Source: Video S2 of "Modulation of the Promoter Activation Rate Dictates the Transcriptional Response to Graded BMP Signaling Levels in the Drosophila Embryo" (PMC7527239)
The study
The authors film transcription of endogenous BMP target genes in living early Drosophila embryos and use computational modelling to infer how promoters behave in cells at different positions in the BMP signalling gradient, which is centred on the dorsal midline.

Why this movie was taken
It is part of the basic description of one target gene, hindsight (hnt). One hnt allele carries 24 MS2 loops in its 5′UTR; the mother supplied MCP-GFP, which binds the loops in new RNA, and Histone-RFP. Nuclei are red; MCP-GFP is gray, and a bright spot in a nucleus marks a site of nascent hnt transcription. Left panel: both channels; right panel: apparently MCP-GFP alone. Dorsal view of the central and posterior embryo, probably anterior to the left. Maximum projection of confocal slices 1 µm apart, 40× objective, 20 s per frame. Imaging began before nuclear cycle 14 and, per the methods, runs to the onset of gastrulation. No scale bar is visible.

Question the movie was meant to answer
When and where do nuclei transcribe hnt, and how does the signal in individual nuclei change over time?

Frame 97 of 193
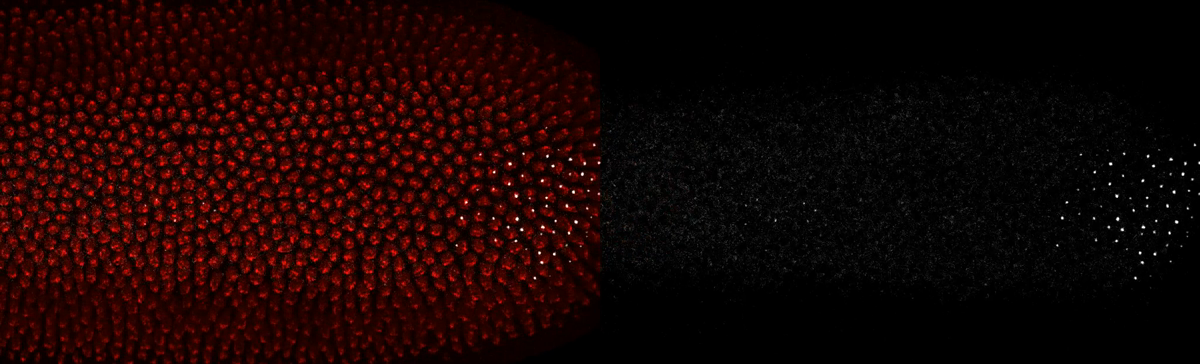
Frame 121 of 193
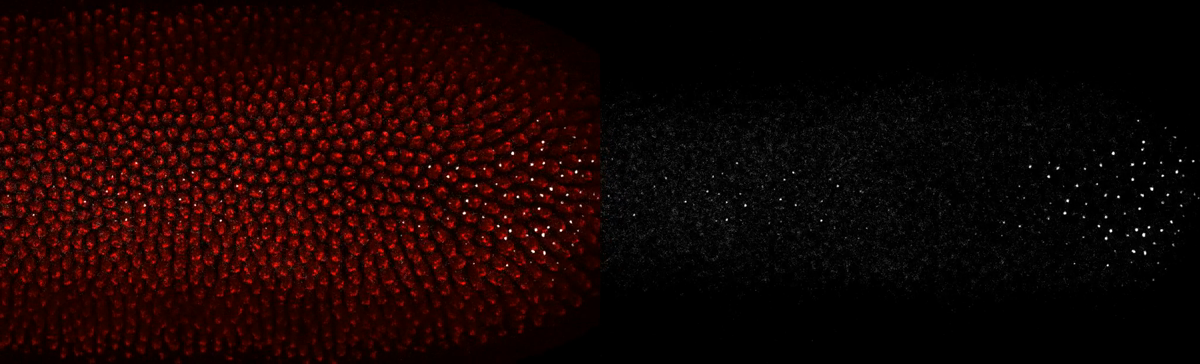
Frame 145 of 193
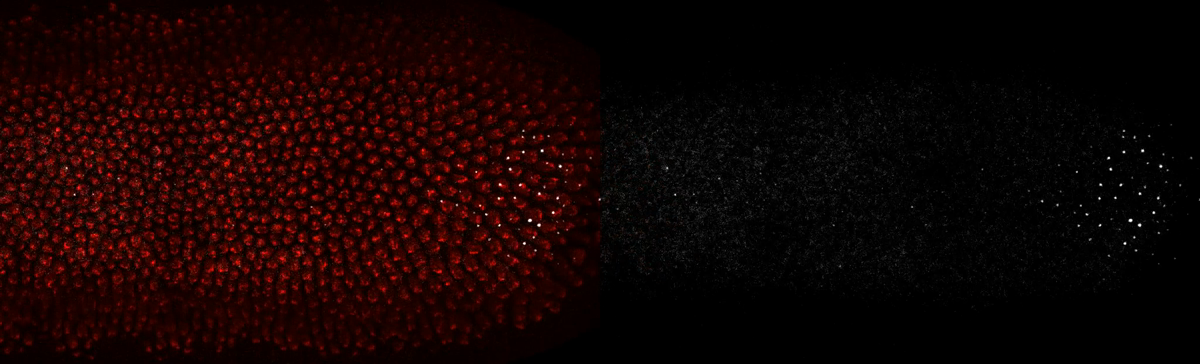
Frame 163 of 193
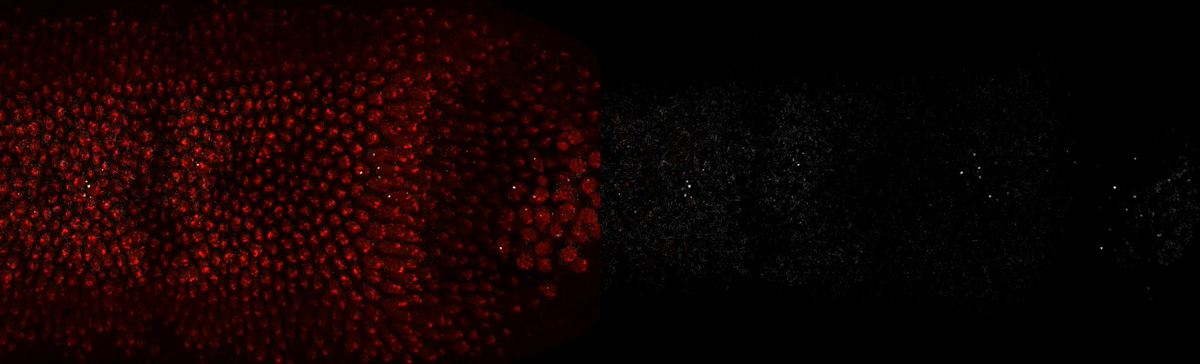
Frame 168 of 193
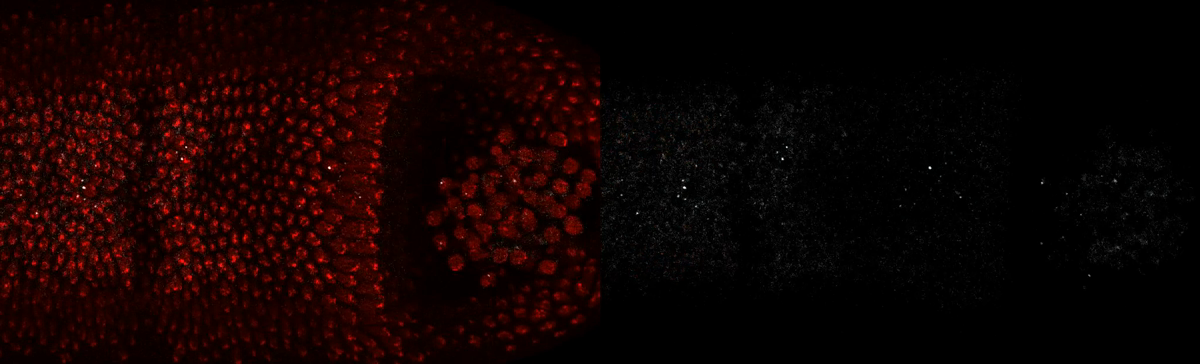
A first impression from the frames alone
A mostly silent midline stretch separates two hnt domains and responds late. Seen: at frames 116-127 a posterior patch and a central strip are active, with few spots between them. According to the earlier tracing of tissue, much of the late activity between groove and rim comes from this quiet stretch, though the loci nearest the rim may come from the patch front. Established: the BMP gradient runs along the dorsal midline. Inference: an anterior-posterior input delays the BMP response here, or separate enhancers drive the two domains. MCP-GFP speckle and Histone-RFP also look somewhat weaker in this stretch, so weak spots may be missed there.

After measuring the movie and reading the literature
Gap between two hnt domains fills late
In one fly embryo, a stretch of cells along the back between two regions transcribing the gene hindsight stays nearly silent until about an hour into the cell cycle, and then supplies 16 of the 23 active sites that could be traced back from the last frame.

Cause first: nothing here tests it. No pMad, Zen, mutant or enhancer data are available, and late filling could be examined in this one embryo only.

What is seen. hnt appears in a posterior patch and then in a narrow central strip. Between them the midline is nearly silent: over frames 113-128 there are 20.0 spots per frame in the strip, 27.6 in the patch and 1.9 in the gap. MCP-GFP speckle is weaker in the gap than in the strip, as the first reader noted, but the patch is as dim and holds the brightest spots, and a threshold near noise finds nothing extra in those frames. The silence is not complete: a few gap loci appear at frames 129-144.

Where late loci come from. Traced back to frame 116, none of the frame-176 loci came from the gap; 8 came from the rear of the strip and 5 from the patch fringe. Gap-derived loci then number 3, 6, 8, 10, 12 and, at frame 193, 16 of 23 traceable; 13 of these 16 had no earlier active frame in 97-150. The first reader was right for the closing frames, and right to suspect the rim cluster. Against this, a forward track of the midline core found only 2 of 19 gap nuclei turning on after frame 168, and 3 on by frame 150. Both tracks are 2D in folding tissue. The late origin is probable; the fraction of cells responding is unknown.

What is inferred. The one other hnt-locus movie, with the ush promoter (mmc7), has a shallow gap; the two ush-locus movies, one with the hnt promoter (mmc6), have none. This hints that the gap belongs to hnt sequence outside the core promoter. But it is one embryo per genotype, the ush window is more anterior, and ush onset is itself uneven. Uneven BMP or Zen, separate enhancers and a new gastrulation-stage input all remain open.

What the paper has. Fig S1Bi shows both domains and the gap, Fig S1A the in situ pattern, and the text gives AP modulation as its reason to analyse only the centre. Fig S1E plots hnt onset rising to about 40-50 min at the posterior edge, although the text says onset varies little along AP. Analysis stops at 50 min. Figs 3D, S4 and S7 were not viewed. The finding is real and mostly in the paper; what remains is a late tail counted in one embryo.

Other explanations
1. Optical loss in the gap (about 0.05). For: speckle halves from strip to gap. Against: patch and fringe are as dim and brighter-spotted; no hidden excess at threshold 12 in frames 113-128.
2. Late loci are displaced strip or fringe cells (about 0.15 for frames 186-193; correct for 13 of 24 traced loci at frame 176, the other 11 lying anterior). For: forward track found only 2 of 19 core nuclei on late; 2D tracking in folding tissue. Against: 16 of 23 at frame 193, with the same loci returning to the same source in successive frames.
3. Uneven BMP/pMad or Zen along AP, read by a high-threshold gene (about 0.35, overlapping the best explanation). For: hnt needs Zen and peak BMP; ush onset is itself uneven along AP. Against: ush ends up continuous, but it is not position-matched.
4. A new gastrulation-stage input rather than a delayed early response (about 0.3). For: gap loci at frame 193 trace to y 165-240, about 40 px either side of the midline, and appear together late. Untested.
5. One-embryo variation (about 0.1 for the gap, unknown for late filling). Against for the gap: mmc7 and the in situ images of Fig S1A.

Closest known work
Nearest: PMC7527239, the source (opened). Same: two domains, gap, later onset posteriorly within 50 min. Left as new: only that gap cells supply 16 of 23 traced loci at the end of this one movie.
PMC10283159 (opened, passages): hnt-MS2 in the posterior domain with a broad range of onset times; no gap or late filling in the passages read.
PMC4933369 (opened, passages): stage 6 hnt in situ; midline hnt lost in zen, altered in egfr and kek1 mutants; no gap timing in the passages read.
PMC5224919 (opened, passages): BMP and zen both needed for Drosophila hnt at blastoderm; no AP timing.
PMC11381920 (opened, passages): live BMP dynamics in cross-section near the posterior; no hnt AP comparison in the passages read.
Ashe et al. 2000 (cited for AP modulation): not found in the searches, not read.

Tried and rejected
Flow-only mapping: also gives a late wave at frame-116 x 300-450 (5.8 and 8.0 spots per frame at x 300-400 in frames 189-193), but persistent loci slide in position, so it was replaced by template matching. Forward nucleus tracking went against a large response: 2 of 19 core gap nuclei on after frame 168. Nearest-nucleus matching left 14-26 late spots unmatched and is not used. Lower thresholds found no hidden gap activity at frames 113-128, but some at 129-144. That all rim-side late loci come from the gap was rejected at frame 176. mmc4 and mmc5 (both ush) were not opened.

